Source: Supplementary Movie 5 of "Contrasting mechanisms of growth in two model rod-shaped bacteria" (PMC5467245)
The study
The authors use total internal reflection fluorescence (TIRF) microscopy and particle tracking to follow MreB, an actin-like protein associated with the sidewall-synthesis machinery, in Bacillus subtilis and Escherichia coli growing in different media.

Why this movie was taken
It shows representative exponentially growing E. coli cells at 37 °C on agarose pads. Their only MreB is MreB-msfGFP(SW), an internal sandwich fusion expressed from the native locus; the greyscale signal is this fusion. TIRF lights up only the part of the cell near the coverslip (about 200 nm deep). Left panel: rich medium (LB). Right panel: nutrient-poor medium (S). Exposure 100 ms, one frame per second for about 2 min; the printed clock appears to be min:s. No scale bar; camera pixels were 64 nm, but whether the movie was rescaled is not stated. The last frame is not a time point but a maximum intensity projection of the whole movie.

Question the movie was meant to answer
How is MreB distributed at the cell surface, how does it behave over time, and how do the two media compare?

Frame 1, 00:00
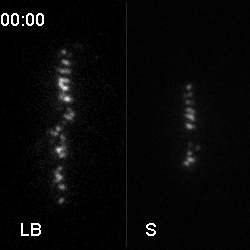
MreB polymerises on ATP into short filaments bound to the inner face of the cytoplasmic membrane. Other work shows that it associates there with the elongation machinery (RodZ, MreC/MreD, the glycosyltransferase RodA and the transpeptidase PBP2), which inserts new peptidoglycan into the sidewall so that the rod lengthens without widening. In those studies the filaments lie roughly across the long axis and travel around the circumference, driven by wall synthesis rather than treadmilling. The experiment asks whether the number, arrangement or movement of these assemblies changes when nutrients set a different growth rate.

At this moment MreB in both media is broken into separate patches along the coverslip-facing sidewall, with dim gaps between them and no continuous helix. Several patches are short bars lying across the cell or slightly tilted, as expected for circumferential filaments. The C-shaped assembly in the LB cell is probably neighbouring patches merged by the diffraction limit. The LB rods, probably two or more end to end, carry patches over a longer, wider stretch than the S cells, fitting the larger size of fast-growing E. coli. The gap in the S row may be a boundary between cells or a division site. Brightness cannot be compared without knowing the display scaling, and a single frame cannot show motion.

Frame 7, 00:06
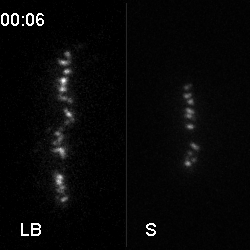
MreB assemblies in both media are travelling mostly around the cell's short axis rather than along its length. Over six seconds many patches shift sideways by a fraction of the visible cell width while staying near the same axial position. Near the far end of the LB row, neighbouring patches on the same rod move in opposite directions, which argues against rolling of the whole cell or stage drift. Other work explains this: each filament moves independently with its own synthesis machinery, and either direction around the circumference is possible.

The C-shaped LB assembly has resolved into two stacked patches, supporting the earlier idea of merged neighbours. In S, two faint patches lie just beyond the gap, one at the cell edge and one nearer the midline; they brighten, close up and end as one tilted bar. Two filaments rotating toward each other would do this, although local polymerisation could add to the brightness. The gap itself persists. Both cells therefore have mobile MreB, but so short an interval cannot rank their speeds.

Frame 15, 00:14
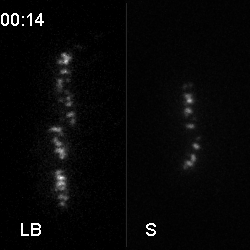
MreB assemblies keep turning over within the illuminated strip of membrane, as expected if each travels around the circumference and passes through the TIRF zone. In LB, the brightest pair in the upper part of the chain dims over these eight seconds and ends as a weak streak on one cell edge. Meanwhile, beyond the kink, a faint patch appears at that same edge, brightens and extends inward, ending as a bar across the cell, probably together with a neighbour. Opposite changes in the same panel argue against bleaching or focus drift as the main cause. Filaments rotating out of and into the evanescent field fit best, though local disassembly and assembly could contribute.

In S, neighbouring patches close up into brighter clusters, and the two patches near the far end become a hook, most likely by sliding past each other within the diffraction limit rather than fusing. One bar near the gap hardly moves. The gap remains, but a faint patch now appears at its edge. Neither medium is clearly faster.

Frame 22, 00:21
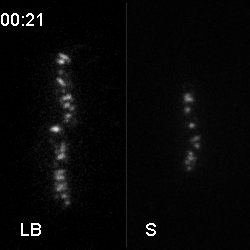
MreB assemblies keep crossing the TIRF zone in both media. The clearest exit is in LB: near the end farthest from the kink, a short bar slides to one cell edge and dims at almost constant axial position, as expected for a filament following the curved membrane away from the coverslip. Next to it, a diffuse edge patch sharpens into a bright tilted bar, and patches nearer the kink brighten into transverse bars, so local loss is balanced by arrivals.

Just beyond the kink, the long bar shortens and brightens with little net displacement. Two filaments converging within the diffraction limit could do this, as could bundling; elongation of a single filament would not. The edge patch beside it disappears.

In S, the faint patch beside the gap extends inward as a tilted bar, while the dim pair at the opposite end fades out. The gap is now no wider than other spaces between patches, but MreB has only lined its margins and not entered it, so a division site or cell boundary there remains possible. The media still cannot be ranked by speed.

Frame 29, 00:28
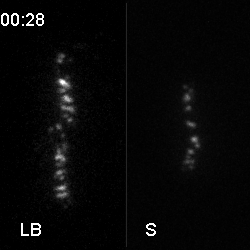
MreB filaments in LB appear to converge and then separate, showing that a bright patch need not be a stable assembly. The compact patch just beyond the kink holds together for about three seconds, stretches across the cell, then splits: one faint part shifts toward the outer edge, the other toward the midline. Two filaments passing in opposite directions on neighbouring tracks explain both its earlier brightening and this split, and make lasting bundling less likely. Breakage of one assembly remains possible, and because the inward-moving part also stays dim, some disassembly may contribute.

Elsewhere in LB, the tilted bar above the kink brightens as a fainter patch from the opposite side merges with it, side-by-side patches join into a transverse bar, and the far end resolves into two parallel bars, probably separate circumferential filaments.

In S, two faint patches appear at the end where a pair had faded, the central spot spreads into a tilted bar, and the hooked cluster loosens. MreB therefore remains mobile in both media, without a clear speed difference.

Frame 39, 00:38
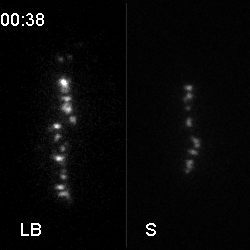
MreB filaments in the LB chain keep crossing the TIRF zone independently, and one crossing can be followed clearly. Beyond the kink, a faint patch moves steadily from the inner side of the rod across the midline toward the outer edge, at nearly fixed axial position. It covers about 0.3 µm in ten seconds (near 30 nm/s if the camera pixels were not rescaled) and brightens over that time, as a filament would when it rotates onto the membrane nearest the coverslip. Across the kink, a patch shifts toward the opposite edge. Nearer the free end beyond the kink, a pair gives way to one patch displaced in that opposite direction too, consistent with separately driven circumferential filaments.

The dim inner fragment from the earlier split fades slightly, then becomes a bright spot while drifting back outward. This weakens my suggestion of disassembly: another filament probably arrived there, although polymerisation or reversal is possible. Its outer partner disappears, probably around the sidewall.

In S, the bar beside the gap compacts toward one edge as a patch beyond it moves the other way, and the faint end pair becomes a transverse bar. The two media share this behaviour, but these few displacements cannot rank their speeds.

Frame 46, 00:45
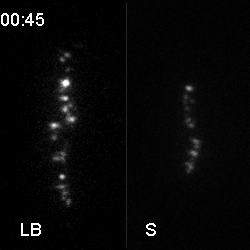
MreB filaments in LB keep crossing the TIRF zone, and the crossing described beyond the kink now nears its end. That patch continues to the outer cell edge at almost fixed axial position, dimming as it arrives. Brightening near the midline and then fading at the edge fits a filament following the curved membrane away from the coverslip, more than one disassembling in place. Across the kink, the opposite edge patch brightens and extends inward, so neither bleaching nor focus loss explains the fading.

Farther along, the bright transverse bar dims, widens and separates into two parts, while a faint patch beside it fades into a streak at the bar's inner end. Filaments moving apart would do this, although partial depolymerisation is possible. The brightest LB assembly only creeps sideways, at about half the speed of the crossing patch or less. It is therefore not parked, but either a slow filament or several overlapping ones whose movements partly cancel.

In S, the central patch resolves into two, and the second patch from one end gives way to two faint ones. Overlapping filaments therefore probably separate in both media, with no clear speed difference.

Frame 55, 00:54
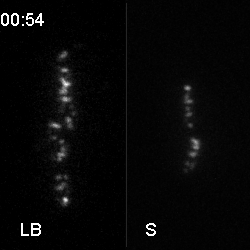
MreB's brightest LB assembly, which had only crept sideways, now appears to be a composite of overlapping filaments. A faint patch brightens on its kink-facing side over several seconds. Then, within the last two seconds, the compact core gives way to a dimmer forked shape. Filaments sliding apart explain this best, though partial disassembly would also dim the core. Its earlier slowness therefore need not mean that MreB was inactive there: opposing filaments could partly cancel each other's apparent displacement.

Beyond the kink, the edge patch extends inward as a tilted bar and then dims, while the patch across from it moves toward the midline and becomes two stacked parts. At the chain's far end, a weak edge patch brightens as it shifts inward, probably a filament rotating into the TIRF zone, just as the neighbouring spot weakens into two.

In S, faint patches in the upper group become transverse bars, one of the central pair disappears, and the cluster at the far end fades into weak spots. MreB keeps redistributing in both media, again without a clear speed difference.

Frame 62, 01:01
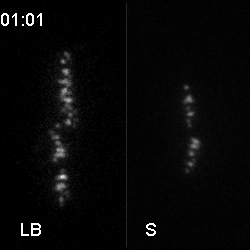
MreB filaments can build a bright assembly within seconds by converging. Toward the far end of the LB chain, two dim patches lie side by side across the cell; the inner-facing gap between them closes and they become one bright transverse bar at constant axial position. Opposing circumferential movement would do this, though added polymerisation could contribute. The terminal bright spot meanwhile dims and shifts sideways, so gain and loss are again local. The forked remnant of the formerly brightest LB assembly resolves into separate bars, supporting a composite.

Just beyond the kink, the edge bar shortens, moves inward and fades before crossing the cell. Curvature near a pole could carry it out of the TIRF zone, but partial disassembly is equally plausible.

In S, a faint pair near one end likewise becomes a brighter bar. Its central gap is again the widest between patches and the groups beside it are laterally offset, which favours a cell boundary or division site there. Speeds remain unranked.

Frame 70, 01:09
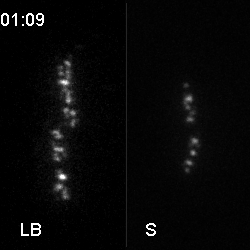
An MreB assembly near the free end of the LB chain across the kink has been carried from just short of the midline nearly to one cell edge, at almost constant axial position. Its compact patch covers most of the distance, about 0.3 µm, in the first five seconds and then stalls. Curvature alone would make a filament appear to slow near the edge, but it should also dim there, and this patch brightens slightly. It has therefore probably met another assembly at that edge, or gained polymer.

Its neighbour dims and gives way to side-by-side patches, while the next transverse bar shortens and brightens. Separating and converging filaments explain both, although exchange with MreB subunits remains possible. Beside the kink, another patch slides to the outer edge, and the small spot across from it disappears.

In S, one bar above the gap weakens toward an edge as a faint patch beside it becomes a bar, and the double cluster below reduces mainly to one spot. The central gap stays empty, keeping a cell boundary or division site plausible. Both media still show local redistribution, without a defensible speed ranking.

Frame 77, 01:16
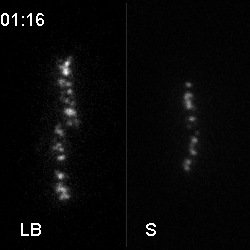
MreB assemblies in LB are again being built and taken apart at the same time, by movements around the circumference. Beside the kink, two patches lying side by side close their gap within about three seconds and become one compact bright bar, which then holds its place. Farther along the same rod, a bright transverse bar dims and separates into two, while the patches at that end gather into a brighter cluster. Converging and separating filaments account for these opposite changes better than bleaching does, though subunit exchange could contribute. Across the kink, an edge patch slides toward the midline at nearly constant axial position, as one driven filament would.

In S, the end spot and the bar above the gap both shift sideways in the same direction, and the cluster between them lengthens along the cell. Faint patches now appear at both margins of the central gap, but none lies within it; a cell boundary or division site remains possible but unproven. The media still look alike in behaviour.

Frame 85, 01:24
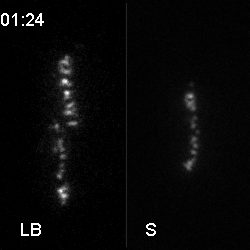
MreB filaments near the kink in LB sort into separate transverse bars. The compact bar that had just formed there dims and leaves two stacked bars, one tilted, so that assembly was probably another temporary overlap. Next to it, diffuse signal at the rod's kink end sharpens into a thin bar that lengthens toward one edge, as filaments arriving on one track would do, though polymerisation could add to it. This bar now lies almost beside a patch from the rod across the kink, which favours two cells meeting there. Farther up, a side-by-side pair merges into one bright patch while the end cluster opens into a hollow shape, probably arcs of several filaments rather than a closed ring.

In S, the end spot slides sideways and fades near the edge, consistent with exit around the sidewall. The patch above the central gap dims and splits, and patches below it separate. They now crowd both margins of the gap without crossing it, and those below are displaced sideways from those above, as expected if two cells meet there, though a division site is not excluded. Speeds remain unranked.

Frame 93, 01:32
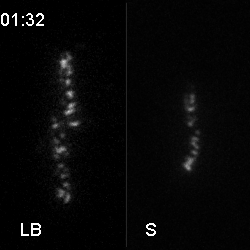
MreB filaments in the LB rod beyond the kink are moving around the circumference in opposite directions, now seen as a clear pair. One small patch slides steadily to the outer edge while another, a little nearer the free end, slides the other way. Both keep nearly the same axial positions, and a patch between them barely shifts. A dim space also lies between them, so if two cells meet there each could be rolling separately. On the kink side, however, a third patch moves against the first as two side-by-side spots close up into a bright bar, which separately driven filaments explain better. The end cluster meanwhile opens into two parts.

The hollow shape at the opposite LB end breaks into a bright spot and weaker patches, supporting separate arcs over a ring. The thin bar beside the kink drifts only slightly and neither lengthens nor dims, so slow or balanced movement is possible.

In S, a similar hollow cluster resolves into an edge streak and a transverse bar, and the patch below it moves sideways. Three patches farther along hardly change, yet some LB patches are equally slow, so this does not show slower MreB in S.

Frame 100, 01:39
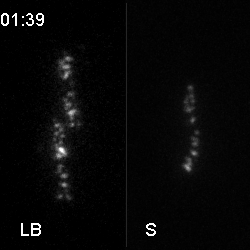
MreB near the LB kink shows one loss that circumferential motion explains poorly. The thin bar there holds its shape for several seconds, then within about a second gives way to two dim spots, the outer one fading further. Two overlapping filaments could separate, but travel elsewhere in this cell takes several seconds, so breakage or partial disassembly is a serious alternative. Farther up the same rod, a small patch instead fades gradually while drifting toward one edge, leaving a gap, as expected for a filament leaving the TIRF zone.

Beyond the kink, the bar formed by two converging spots contracts into the brightest LB assembly and remains, so overlap or added polymer can outlast a brief crossing. The bright spot at the opposite end resolves into three stacked bars.

In S, a new spot brightens beyond the end group, which breaks into weak spots, and the patch below shifts sideways. Assemblies there remain mobile too, with no speed ranking.

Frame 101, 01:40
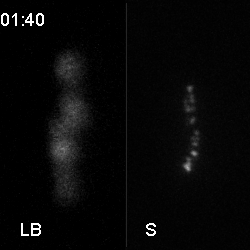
MreB in the LB cells has almost certainly not dispersed: within one second every patch along the chain blurs into a broad haze, which fits a loss of focus in that recording. Depolymerised MreB would spread through the cytoplasm but stay inside the cell, whereas this haze extends beyond the former cell edges. Its brightest part still lies where the brightest assembly was, beyond the kink, and its dimmer necks match earlier gaps between patches. Simultaneous disassembly throughout the chain would also be very different from the local, independent changes seen so far. This frame therefore says nothing about LB filament movement.

MreB in S, recorded separately, stays in distinct patches. Most hardly move in this second, and the small brightness changes at the end spot and the far cluster are too slight to interpret. That is expected: E. coli MreB in other work travels only tens of nanometres per second, well below the diffraction limit.

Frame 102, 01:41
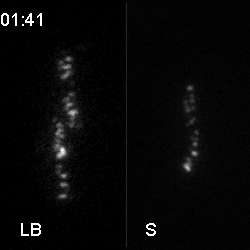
MreB in the LB cells was still assembled on the membrane throughout the haze: one second later the separate patches are back along the whole chain, which confirms a brief loss of focus. Filaments that had truly depolymerised would have had to rebuild everywhere at once. Instead, the brightest assembly is again beyond the kink, and the stack of short bars at the opposite end is recognisable from before the blur. Distinct transverse bars also remain toward the free end, where the last one has replaced two side-by-side spots seen just before the blur, so filaments probably kept converging meanwhile. Because refocusing can change how deeply the evanescent field reaches into each cell, small brightness differences across this gap should not be read as polymerisation or filament exit.

In S, MreB largely keeps its arrangement. The patch above the central gap now looks more like a tilted bar, perhaps two filaments beginning to separate, but one second is too short to distinguish this from flicker. The interval adds nothing to a speed comparison.

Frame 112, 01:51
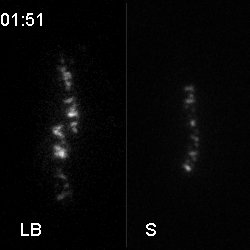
MreB filaments beside the LB kink briefly line up and then fan apart, showing how independent circumferential filaments can mimic a lengthwise cable. Just beyond the kink, staggered patches draw into a narrow row along the cell within about three seconds. The row then widens over the next several seconds and ends as a bright V, so filaments passing on neighbouring tracks explain it better than one axial polymer. The brightest assembly nearby broadens into overlapping parts.

Across the kink, a transverse bar brightens while two patches emerge from diffuse signal; farther up, a new spot brightens as the terminal bars weaken. The three bars at the opposite free end dim into thin streaks, the middle one splitting first. Exit or separation fits, although partial disassembly or that end lifting slightly is possible.

In S, the bar above the central gap contracts into one spot, contradicting my suggestion that its filaments were separating. The end spot and a lower patch instead spread into transverse bars, while the far cluster scarcely moves. Speeds remain unranked.

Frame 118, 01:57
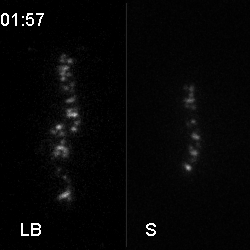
MreB's brightest LB assembly is opening up again. Over about six seconds its core dims and the patch becomes an arch with a darker centre. That suggests several filaments drifting apart, since a single bar could not leave a gap in its middle without breaking. The V beside the kink likewise breaks into one bright spot and weaker patches, supporting several overlapping filaments. Across the kink, two adjoining patches shift apart, one toward the outer edge and the other inward.

At the free end beyond the kink, the last thin streak brightens into a tilted bar while its neighbours stay dim. This makes my suggestion that the end was lifting unlikely; a filament rotating into the TIRF zone or local polymerisation fits better. Two spots also strengthen at the opposite end.

In S, the end bar splits into two weak spots and the spot above the central gap dims, while two patches farther along brighten and compact. The far cluster stays put. Redistribution remains local in both media, with speeds unranked.

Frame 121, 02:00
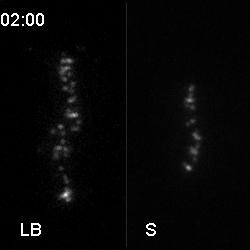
MreB filaments at the free end beyond the LB kink are gathering while the assembly farther up the same rod keeps coming apart. Over three seconds, the tilted terminal bar becomes a brighter, compact cluster with arms in several directions. One straight filament cannot make that shape, so the single arriving filament I proposed is probably too simple: several now overlap there, perhaps with added polymer. The arch meanwhile dims and its crown weakens, leaving two sides joined only faintly, which supports separate filaments moving apart. Its dimming is weak evidence for disassembly, because both LB rods have lost about a quarter of their signal over the last ten seconds while S has not, so a shared change in illumination or focus may contribute.

Across the kink, an edge spot spreads into a weak transverse bar, and two spots at the chain's opposite end join into another. Such joining within a few seconds fits circumferential convergence.

In S, one of the weak end spots disappears while the bar beside it brightens slightly and compacts. The far cluster stays put. Three seconds of such small changes still cannot rank the media by speed.

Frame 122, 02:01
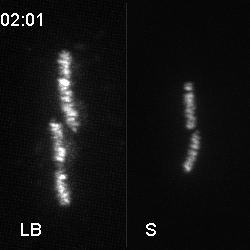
This is not a burst of polymerisation: the frame collapses the whole movie, keeping each pixel's brightest moment. MreB's separate patches have together visited nearly the whole visible sidewall in both media. They leave closely spaced bands running roughly across each rod, with no lengthwise cable or continuous helix. That supports circumferential travel, through which few, sparse filaments could spread wall synthesis along the cell, although a stationary transverse filament would also leave a band.

The LB kink is two overlapping, offset rod ends, so two cells meet there. Farther down, a dim interval crosses the lower rod, probably a division site or pole-to-pole junction. It was not empty: a weak patch lay within it from about 01:23 to 01:44, so part of its dimness may be membrane curving away from the coverslip. In S, the central gap was never bridged between two offset, differently angled rods, as expected for a cell boundary; a second narrow gap near one end is unexplained. Low MreB at the boundary fits its known avoidance of poles (PMC6052060).

The LB rods are wider, and the undivided upper one is longer than either S rod, but the arrangement is alike. The projection discards timing, so it cannot rank speeds.

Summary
MreB polymerises into short membrane-bound filaments associated with the elongation machinery. Other work shows that sidewall synthesis drives them around the circumference. Here, MreB formed separate patches and short transverse bars in both media from 00:00. Many shifted sideways at nearly constant axial position; one LB patch crossed from the inner side to the outer edge in about 17 seconds (00:28–00:45), near 30 nm/s if the 64 nm pixels were not rescaled. Neighbours on the same LB rod moved in opposite directions at 00:00–00:06, which excludes whole-cell rolling as the sole cause and fits independently driven filaments; over the movie, directed LB tracks went both ways about equally. Bright assemblies formed and came apart within seconds, probably because filaments overlapped within the diffraction limit (merging by 01:01 and 01:16, opening at 00:54 and 01:57), though subunit exchange may contribute. The LB haze at 01:40 was loss of focus; patches were back at 01:41. The projection at 02:01 shows that MreB collectively visited most of the coverslip-facing sidewall, leaving transverse bands and few gaps. Sparse filaments could thus distribute synthesis widely, although the movie shows MreB, not new wall.

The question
Distribution is clear: at 00:00, 00:38 and 01:16 MreB forms discrete patches in both media, roughly two per micrometre of rod, with no continuous helix. Behaviour is fairly clear: tracked patches moved mainly across the cell, and the bands at 02:01 agree, although stationary transverse filaments would also leave bands. The comparison shows similar organisation and only modest differences in motion. Patches in steady transverse motion travelled at about 26–29 nm/s in LB and 19–23 nm/s in S, and near-still stretches were commoner in S (about 40% against 20%). The whole pattern nevertheless lost half its similarity in about 6–7 seconds in LB and 7–8 seconds in S, so renewal differed little. These values come from one field each and cannot establish a medium effect. In other work, E. coli MreB moved at 19.7 ± 8.7 nm/s in rich and 17.6 ± 7.3 nm/s in poor medium, which did not differ significantly (PMC7719821). Patch density depends on the detection threshold and brightness on unknown display scaling, so both need replicate cells. The LB rods are wider; length cannot be compared firmly because the lower LB rod may be two cells.

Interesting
1. MreB leaves narrow, little-visited intervals: across the lower LB rod, and near one end of the upper S rod (02:01). A weak patch lay in the LB interval from about 01:23 to 01:44, so MreB is not fully excluded; a constriction lifting the membrane from the coverslip could explain it, as could new poles. The off-centre S gap could be local curvature or chance. Confidence is high for the gaps, low for the cause. Image FtsZ and a membrane dye, and follow the cells through division.

2. Bright patches often behave like overlapping filaments (00:28, 00:54, 01:57), so one patch may not equal one filament or synthesis complex. Even the brightest LB assembly at 00:45 was creeping sideways rather than parked. Confidence is moderate. Test with super-resolution tracking alongside sparse labelling of MreB and PBP2.

3. A thin LB bar lost its middle within one second near 01:37, leaving two spots about 0.6 µm apart. At the typical speeds here that separation would take ten seconds or more, which suggests breakage or disassembly. Confidence is low to moderate: it is one event, though no focus loss is evident until 01:40. Test with faster, focus-locked imaging and single-molecule lifetimes, with and without the PBP2 inhibitor mecillinam: motion-dependent losses should fall, while disassembly could persist.

